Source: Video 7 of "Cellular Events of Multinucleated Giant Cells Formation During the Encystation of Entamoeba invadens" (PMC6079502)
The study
The authors starve cultures of the reptilian parasite Entamoeba invadens (strain IP-1) in encystation medium and use microscopy to study the rare multinucleated giant cells that appear alongside trophozoites and cysts.

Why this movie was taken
To follow nuclei in living giant cells. Nuclei are labelled with the cell-permeable DNA stain Hoechst 33342 (bright white spots) on a greyscale transmitted-light view from an inverted microscope. Aggregates were dispersed with galactose and the culture diluted. The related figure concerns cells under confinement (between slide and coverslip); whether this applies to this clip is not stated. The printed clock reads 00:00 min at first and 07:27 min at last. Scale bar 50 µm, but its drawn length differs between first and last frames, so the file may join clips or change magnification, and the clock may restart.

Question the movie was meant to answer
How do a giant cell's shape and position change over time, and where are its nuclei as this happens?

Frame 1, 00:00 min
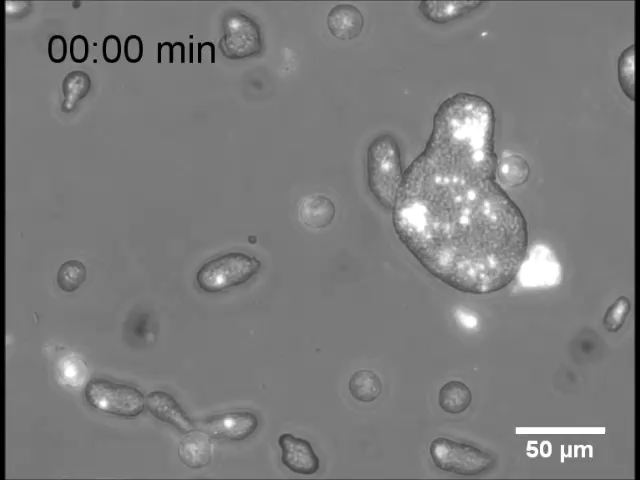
Starved *Entamoeba invadens* normally follows one path: motile, usually uninucleate trophozoites round up, build a chitin wall and become cysts with four nuclei. A few cells instead become multinucleated giants, probably by cell fusion, by nuclear division without cytokinesis, or by both. In other *Entamoeba* work, actomyosin contraction of the cortex pressurises the cytoplasm and drives it into a leading lobe or bleb. The movie tests whether one such system can still move a very large cell, and whether its nuclei are held in place or carried by the flow.

Here one giant, roughly 110 µm long, lies among elongated trophozoites of about 35 µm, most showing one or two Hoechst spots, and small round cells of about 18 µm that are probably encysting or already cysts. The giant has a broad, granular body and a narrower lobe joined by a shallow neck, so its cortex is not uniformly rounded. Its many Hoechst spots are unevenly distributed: dense masses sit in the lobe and at one flank, others are scattered, and four or five small ones form a row below the neck. The masses are saturated, so nuclei there cannot be counted, and some may be ingested DNA. The intensely stained bodies outside are probably dead cells or debris. One frame cannot show whether the lobe is advancing, retracting or dividing off.

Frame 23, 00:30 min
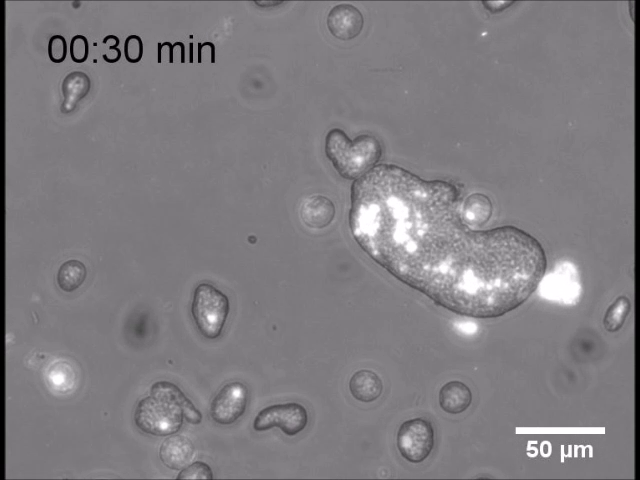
The giant is retracting its lobe and sending that cytoplasm into its body, which answers the earlier question: the lobe was neither advancing nor dividing off. In 30 s its tip withdraws about 50 µm, leaving a small, rough-edged stub that resembles the uroid of other amoebae. Meanwhile the body bulges at two opposite ends, so the cell becomes bean-shaped and its long axis swings round. Probably actomyosin contracts the lobe's cortex and pressure expands weaker cortex elsewhere.

The nuclei are not fixed in place. The lobe's Hoechst-bright mass passes through the neck and enters the body as an elongated column, while the row of small spots tilts and shifts deeper. The flank mass stays near its edge, so transport is uneven, as expected for bulk flow with sluggish regions.

The round cell at the neck travels along while other round cells stay put, so it is probably adhering or dragged. The touching trophozoite bends but remains separate, with no visible fusion.

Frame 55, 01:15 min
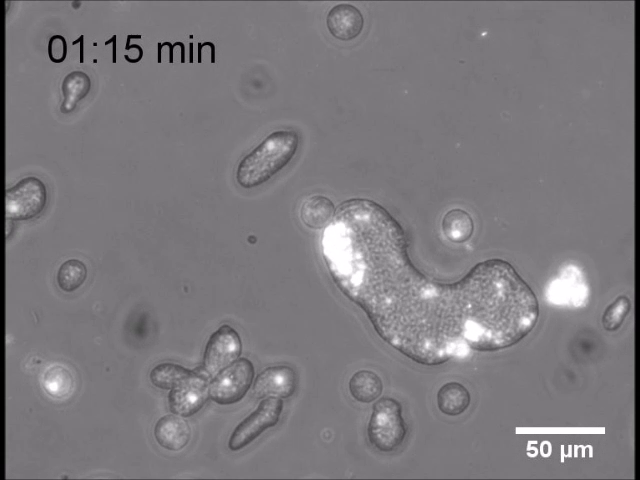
The giant finishes absorbing its stub and moves as one unit, travelling broadside: its concave side withdraws about 35 µm in 45 s while its outer, convex margin advances about 25 µm, deepening the bean into a boomerang. The inner cortex is probably contracting and driving cytoplasm outward, where the margin yields.

The nuclei follow this displacement. The Hoechst-bright column closes on the flank mass until, by about 01:06, they form one crowded patch against the advancing edge, and the row of smaller spots settles along the outer margin. A fainter spot stays near the inner bend, so transport remains uneven. Crowding here is probably passive, not nuclear fusion.

The round cell formerly at the neck stops by about 00:45 and is left behind, so any adhesion was temporary. The touching trophozoite has also crawled free, ruling out fusion in this encounter. An external bright body is pushed along, then overlaps the margin beside a new notch; whether it is being engulfed, or the notch will deepen, is unclear.

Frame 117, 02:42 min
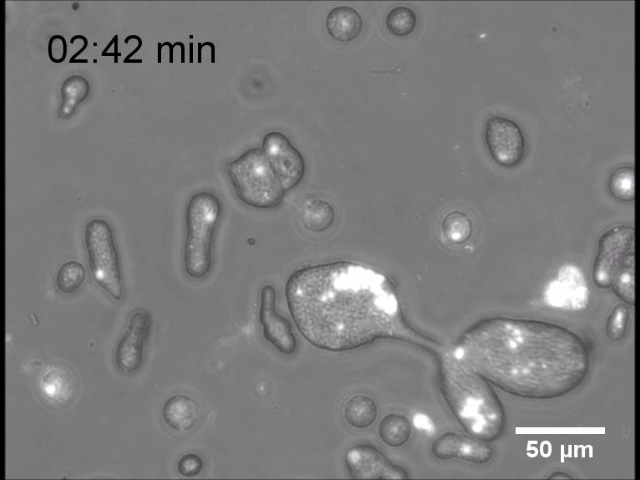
The giant is pulling itself apart, though it has not divided yet: its two ends move in opposite directions and drain the waist between them. The waist narrows mainly from 01:42 to 02:27, then stretches to a thread a few micrometres wide and about 25 µm long, still apparently continuous. This suggests traction-driven fission, perhaps with local actomyosin contraction. The larger half also forks into two lobes, so a second split may be starting; linear streaks in one lobe are consistent with fast streaming.

The nuclei are shared unequally. The largest Hoechst mass stays in one half, sliding from its outer edge to the rear beside the thread, while a smaller cluster enters one lobe of the other half. Cytoplasmic flow, rather than a spindle, probably decides this.

A trophozoite touches the giant's flank at 01:42, just as narrowing begins, slides along it and lies in the waist's concavity from 01:51 to about 02:09. "Midwife" cells are known to help *E. invadens* cut its bridges (PMC6562445). The waist has already narrowed from about 37 to 28 µm before this cell lies against it, and thinning continues after it leaves, but early help cannot be excluded. One bright body at the former notch lies outside by 01:54, so it was not retained.

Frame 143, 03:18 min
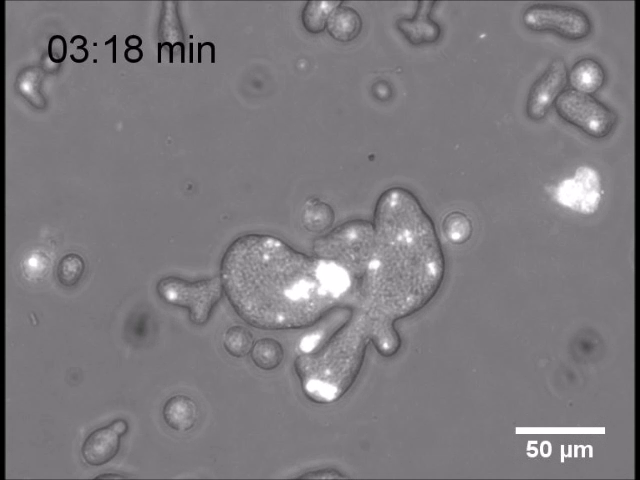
The giant reverses its near-division. Its bridge shortens from about 25 µm at 02:42 to a short stub by 03:06, and by 03:18 the halves abut, so the earlier reading of imminent fission did not hold. In *E. histolytica*, some divisions likewise abort: the bridge contracts and the halves fuse (PMC2659751). Loss of opposing traction and elastic or actomyosin recoil probably pull them together here; a reopened cytoplasmic passage cannot be confirmed.

The forked half redirects its flow. From about 02:54 its larger lobe tapers and shrinks to a small knob, while a new lobe swells beside the former bridge, advancing its margin about 70 µm. A group of nuclei enters this new lobe, but one Hoechst spot stays in the knob's tip. The lower lobe keeps its dense cluster, while the other half's main mass lies against the junction without visibly crossing.

A trophozoite wedges between the halves beside the junction, yet they are not severed; its outline argues against fusion. Loose cells and debris shift abruptly between 03:09 and 03:12 while most attached round cells stay put, so a surge of medium or a recording gap, not drift of the field, makes speeds there uncertain.

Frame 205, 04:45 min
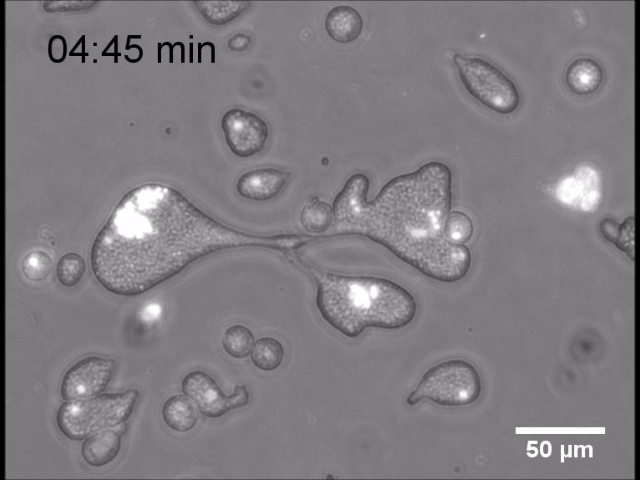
The giant resumes fission, now pulling three ways, so the reversal at 03:18 was only a pause. By 03:48 a large body and two smaller lobes are crawling apart, joined by threads meeting at a Y-shaped junction, and their overall span grows from about 125 to 210 µm. Traction by competing fronts probably drains the cytoplasm outward. The threads thin early and then persist, suggesting that pulling narrows a bridge faster than it severs it.

Each part keeps its own nuclei. The main Hoechst mass moves from beside the junction to the large body's far margin, consistent with forward flow. The lower lobe's cluster instead slips back from its tip after 04:00, so nuclei can lag behind the front. The third part absorbs the knob, then branches and moulds itself around a stationary round cell.

The wedged trophozoite crosses the large body's connection between about 03:39 and 03:48, exactly as this narrows to a thread, and is clear by 03:54. Midwife trophozoites take such a path in *E. invadens* and usually cut the bridge (PMC6562445). This one probably helped to thin it, but severed nothing. Another slides along the large body and departs without fusing.

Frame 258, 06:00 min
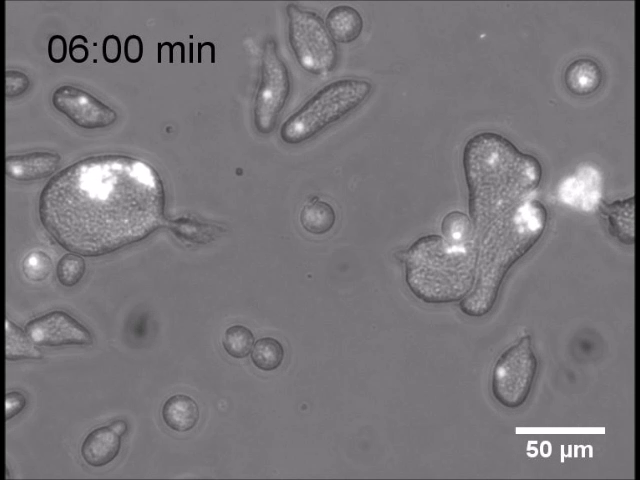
The giant completes its fission, and stretching appears enough for the final break. The lower lobe's thread is last seen at 04:57 and has parted by 05:00. The main bridge, present as a thread since about 03:48, is intact at 05:39 and parted by 05:42. No trophozoite touches it in that period, and one round cell beside it never moves, so a midwife may have helped to thin this bridge earlier but probably did not break it. Prolonged stretching probably narrowed it until its membrane failed and resealed.

The large body stretches sideways, then rounds to about 70 by 55 µm, starting before the break. It keeps the junction's swelling in a frayed tail, which retracts only partly, and nearly all of its Hoechst mass stays inside, along one flank. No visible leakage suggests quick sealing.

The two smaller parts instead touch by about 05:06 and press into one folded outline. Two faint Hoechst spots pass from the rounded part, beside the round cell, into the upper lobe between 05:30 and 05:42, so those two regions are one cell. The dense cluster's part slides across their connection and by 06:00 forms an elongated arm, with a curved boundary still separating it from the rounded part. Overlap of two cells explains this better than refusion, although the arm's upper edge cannot be traced.

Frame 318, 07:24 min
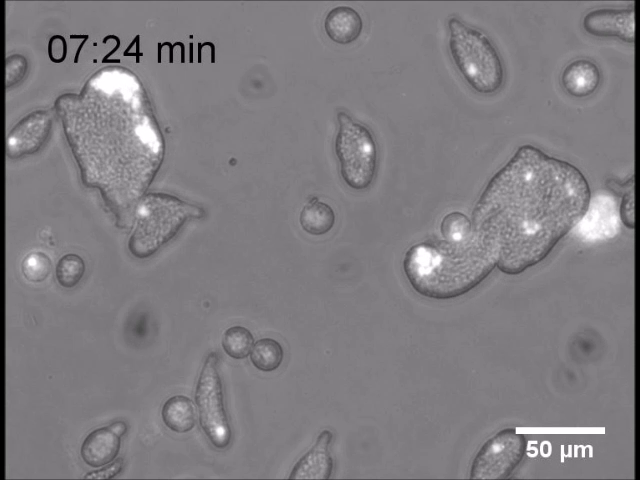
The large product now behaves as one polarised amoeba after fission. Its upper margin bulges beside the Hoechst mass and advances about 50 µm in 84 s, while the frayed bridge remnant swings behind and is drawn into a tapered, rough-edged rear, much like a uroid. Rear contraction probably drives cytoplasm forward. One nuclear patch stays at the front, but the other slips back along the flank. A trophozoite reaches this tail at about 07:03, too late to have helped fission.

The smaller parts exchange places, most likely as two cells sliding over each other. From about 06:39 to 06:57 a curved boundary outlines the dense cluster's part, even around its inner end where it overlaps its neighbour. This part then pushes out a lower-left lobe and its cluster moves into it by 07:24. Meanwhile the neighbour's spots stream from beside the round cell into its broader body, and its old left arm shrinks. The nuclear groups stay unmixed and a notch persists, so refusion is unlikely, though not excluded.

Two trophozoites briefly join in an H-like outline at 06:42, then separate with one Hoechst spot each, showing that close contact need not end in fusion.

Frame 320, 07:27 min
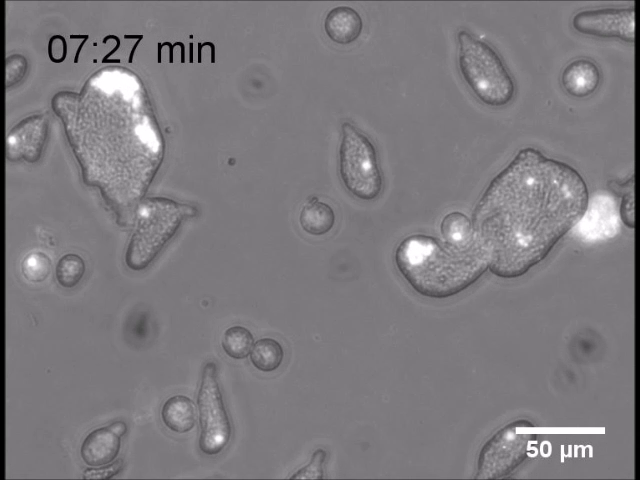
The two smaller parts are still flowing at the last frame, and their nuclei are carried along. In 3 s the lower-left lobe advances its tip about 5 µm, with its dense Hoechst cluster moving about 7 µm and staying near the front. In the broader body, the lower cluster shifts about 7-8 µm toward the junction while the upper spot moves about 3 µm. Linear streaks there suggest streaming, probably driven by cortical contraction. Neighbouring round cells stay put, so drift does not explain this.

This parallel movement would suit flow through one refused cell, but the body's lower margin also bulges that way, and the notch and a curved line at the junction persist. Two cells moving together, one partly over the other, remains the likelier reading, although no gap between them is visible.

The large product barely changes; only its side knob protrudes slightly, and both nuclear patches hold position. The trophozoite beside that knob separates, while the one at the tail lengthens away from it but still touches, with no visible fusion.

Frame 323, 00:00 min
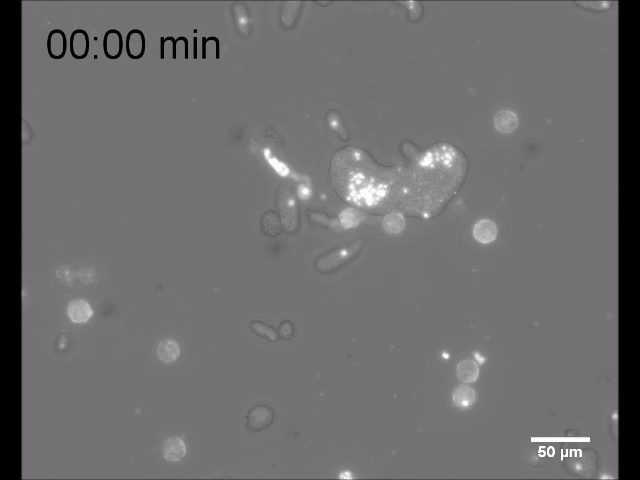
The movie cuts to a second giant in another field, at lower magnification and with the clock restarted, so nothing here continues the earlier fission or shows what became of its products. This giant is about 115 µm long and already bean-shaped, with two broad lobes joined by a wide, granular waist. It is still one cell, and a single frame cannot show which way it is moving.

Its nuclei are better resolved: several dozen similar, round Hoechst spots form a dense cluster in one lobe and a looser one at the far edge of the other, with only a few between. Their regular size suggests separate nuclei gathered by flow, and makes nuclear clusters a likelier reading of the first giant's saturated masses. If the waist parted, each lobe would inherit nuclei.

A small rounded projection in the concavity could be a pseudopod or a neighbouring cell. Two round cells touch the opposite margin, their diffuse, rim-bright signal perhaps from staining of a cyst wall. Nearby trophozoites mostly show one nucleus.

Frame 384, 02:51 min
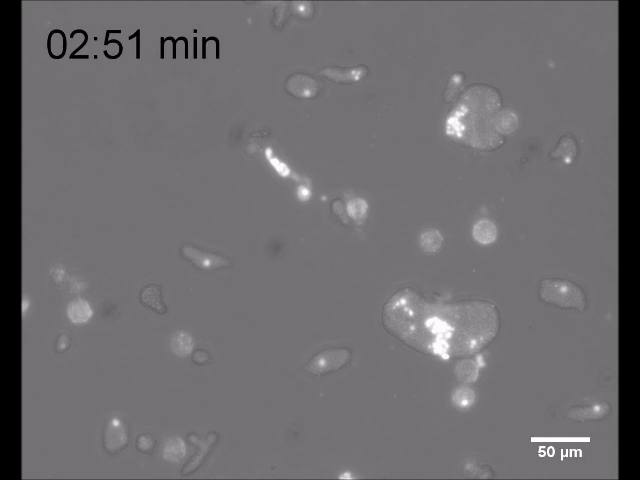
The giant divides in one steady run, without the reversal seen in the first giant. Its two fronts probably pull by traction in opposite directions: a still-broad neck at 01:24 is narrow by 01:57, a thread by 02:24, whole at 02:33 and parted by 02:36. A gap of about 70 µm opens in that 3 s step and both ends retract, suggesting recoil of a stretched bridge and prompt sealing. By 02:51 the products, about 100 and 50 µm across, lie about 120 µm apart with their tails largely withdrawn. No trophozoite is seen at the thinning bridge or at the break, only a stationary round cell.

Both products inherit nuclei, as expected. The smaller keeps the looser cluster as a group. The other cluster is first squeezed into the retracting left lobe, bends around a round cell, then streams into the larger product as a column by 02:24, consistent with contraction-driven flow. That round cell is dragged about 30 µm, then left behind, not engulfed. The cut falls within the original right lobe, not at the initial waist, so shifting flow sets the division site.

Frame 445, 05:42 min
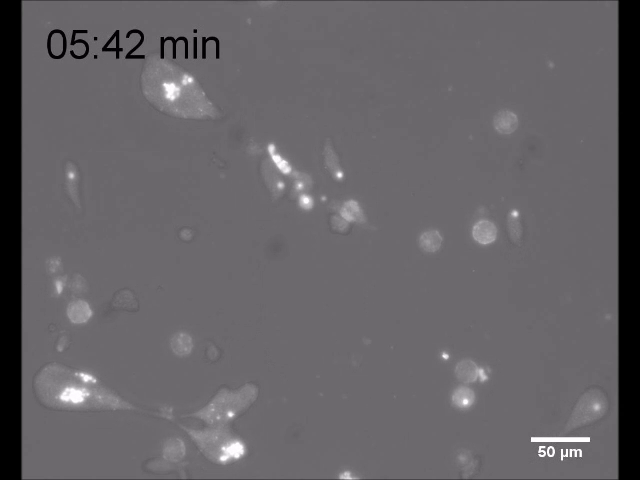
The larger product starts to divide again, once more three ways. By 03:21 it stretches into three lobes; by 03:48 narrow necks separate them, and from 04:18 threads meet at a Y-shaped junction, as in the first giant. Competing traction probably drains cytoplasm outward, but the bridges have not clearly parted by 05:42, again suggesting that they thin faster than they break. The two smaller lobes swing together and press or overlap, so refusion cannot be judged.

This time the main nuclear cluster is itself divided: one part enters the left body, another streams through the neck into the lower lobe, and the upper lobe receives only a few spots. Flow therefore partitions nuclei unequally. One Hoechst-bright body stays fixed as the giant leaves, so it was probably substrate-bound debris lying over or under the cell.

The smaller product crawls steadily about 250 µm, near 1.5 µm/s, keeping its nuclei in two groups. It leaves its round neighbour behind, and trophozoites that touch it around 04:18 show no visible fusion.

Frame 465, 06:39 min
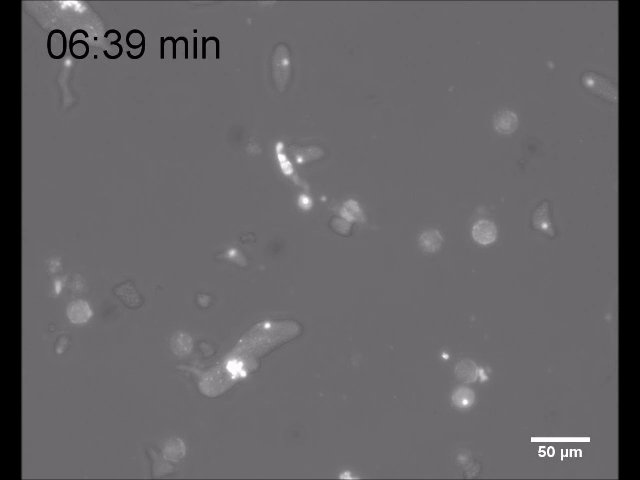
The giant finishes one arm of its three-way split while its other two lobes apparently rejoin. The left body crawls away, stretching its bridge from roughly 30 to 70 µm. A faint thread remains at 06:09, and by 06:12 it has parted with a gap of about 30 µm, probably broken by traction and opened by recoil, with no trophozoite visible there. This product keeps its share of the main nuclear cluster as it leaves the field; the other part retains the junction's swelling as a frayed tail.

The two smaller lobes line up, and by 06:30 their notch has mostly smoothed into one rod about 100 µm long. The dense cluster has shifted from the lower lobe to mid-rod, while the upper lobe's spot stays near the far end. This favours one shared cytoplasm over mere overlap, though a small side bulge persists. Because both lobes probably stayed linked through the junction, their passage may simply have widened, without new membrane fusion.

The earlier, smaller product also crawls partly out of view, its two nuclear groups now in one patch.

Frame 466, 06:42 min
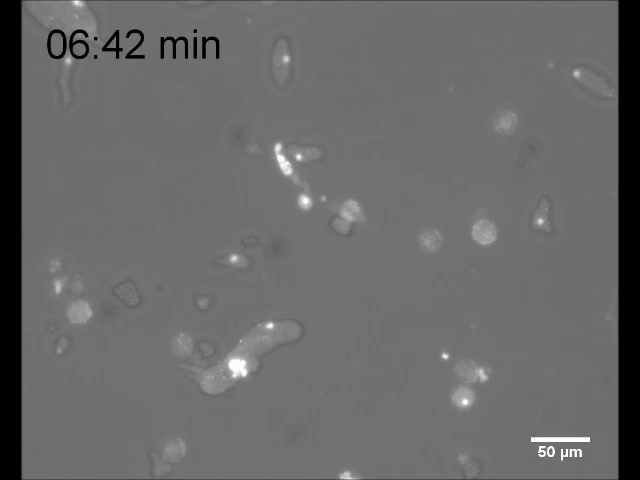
The rod formed from the two rejoined lobes now creeps as one polarised cell, led by the end away from the frayed tail. In 3 s its leading tip advances about 2-3 µm and its rear follows by about 1 µm, while neighbouring round cells stay put, so drift does not explain this. The dense nuclear cluster and the upper spot both shift about 2 µm the same way, which further favours one shared cytoplasm, although coordinated crawling of two cells could look similar over so short a time. Rear contraction probably drives the flow. A small granule at the cell edge barely moves, perhaps because it lies near adherent cortex. The side bulge persists, so merging is not seamless.

The earlier, smaller product keeps crawling out of view, its nuclear patch leading. A trophozoite entering the field advances roughly 10 µm, its single nucleus near the front, so small cells can far outpace the rod.

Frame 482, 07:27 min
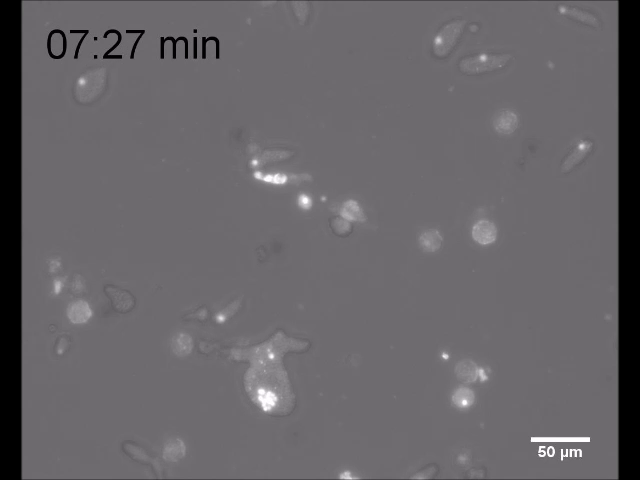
The giant abandons its rod shape and builds a new front sideways, so its polarity at 06:42 was temporary. The old leading arm still advances about 15 µm until 07:06, but from 06:57 the side bulge swells and takes over, growing by about 40 µm into a broad lobe. I read this bulge as a sign of incomplete merging; it was more likely an incipient front. Both older ends thin into arms, and the former leading tip retracts after 07:12, so their contracting cortex probably drives cytoplasm into the lobe.

The dense nuclear cluster enters the lobe early and travels about 37 µm near its front, while the upper spot follows about 25 µm after lagging. This convergence strongly favours one shared cytoplasm. As the lobe widens, the cluster resolves into separate round nuclei, arguing against nuclear fusion.

A trophozoite crawls about 50 µm toward the giant without reaching it. The smaller product leaves the field, its fate unknown.

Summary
Starved *Entamoeba invadens* giants behave as large, multinucleated amoebae. Their cortex probably contracts in one region and drives cytoplasm, with its nuclei, into lobes elsewhere, while opposing fronts can pull the cell apart.

In the first clip, one giant withdraws a lobe by 00:30 and bends into a boomerang by 01:15. It nearly divides at 02:42, then its parts come back together by 03:18. It next pulls three ways through a Y-shaped junction, while a trophozoite crosses the main bridge as this thins (03:39–03:48). The lower lobe's thread parts by 05:00 and the main bridge between 05:39 and 05:42. By 07:24 the large product crawls with a uroid-like tail, while the smaller parts slide past each other, probably as two cells without refusion.

The clock then restarts with a second giant. Its neck thins from 01:24 and parts between 02:33 and 02:36. The larger product stretches three ways from 03:21 and loses its left body by 06:12. The remaining lobes apparently rejoin by 06:30 and send out a new lobe sideways from 06:57 to 07:27.

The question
The movie answers this clearly for shape and position, but only partly for nuclei. Both giants reshape within tens of seconds, change direction and divide; the smaller product of the second giant crawls about 250 µm between 02:51 and 05:42.

Nuclei are not anchored. They usually travel in clusters, often near an advancing front (first clip, 07:24; second, 07:27), but some lag or sit beside a bridge (first clip, 03:18). Fission divides them unequally (second clip, 05:42).

Saturation prevents nuclear counts in the first giant, and two-dimensional views hide depth. Flow is inferred from movement, and neither the giants' origin nor confinement's role can be judged.

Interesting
1. Bridges break with no trophozoite seen at them (first clip, 05:39–05:42; second, 02:33–02:36 and 06:09–06:12), and ends recoil at once, suggesting that stretching alone can finish fission. I am fairly confident of this for the final break only. Trophozoites lay at the first giant's waist (01:51–02:09) and crossed its bridge (03:39–03:48), so midwife cells, known in *E. invadens* (PMC6562445), may aid thinning. Giants could be filmed with and without trophozoites under traction force microscopy.

2. Both giants form Y-shaped junctions, and separated lobes can draw together again. Thin threads may keep a passage that later widens, making division reversible until the bridge breaks; in *E. histolytica*, bridges can contract and halves fuse (PMC2659751). Confidence is moderate for the second giant and low for the first, whose later contact after the break probably did not restore one cell. Photoactivating a cytoplasmic dye in one lobe would show whether it crosses, while a membrane dye would reveal true fusion.

3. Nuclei stay in cohesive groups through squeezing and division, and resolve as separate nuclei at 07:27 in the second clip. They may be linked by cytoskeleton or simply trapped in slow-moving cytoplasm; I am unsure which. Tracking nuclei against inert beads, with and without actin or microtubule inhibitors, would help decide, and culturing the products would show whether unequal inheritance affects survival or encystation.

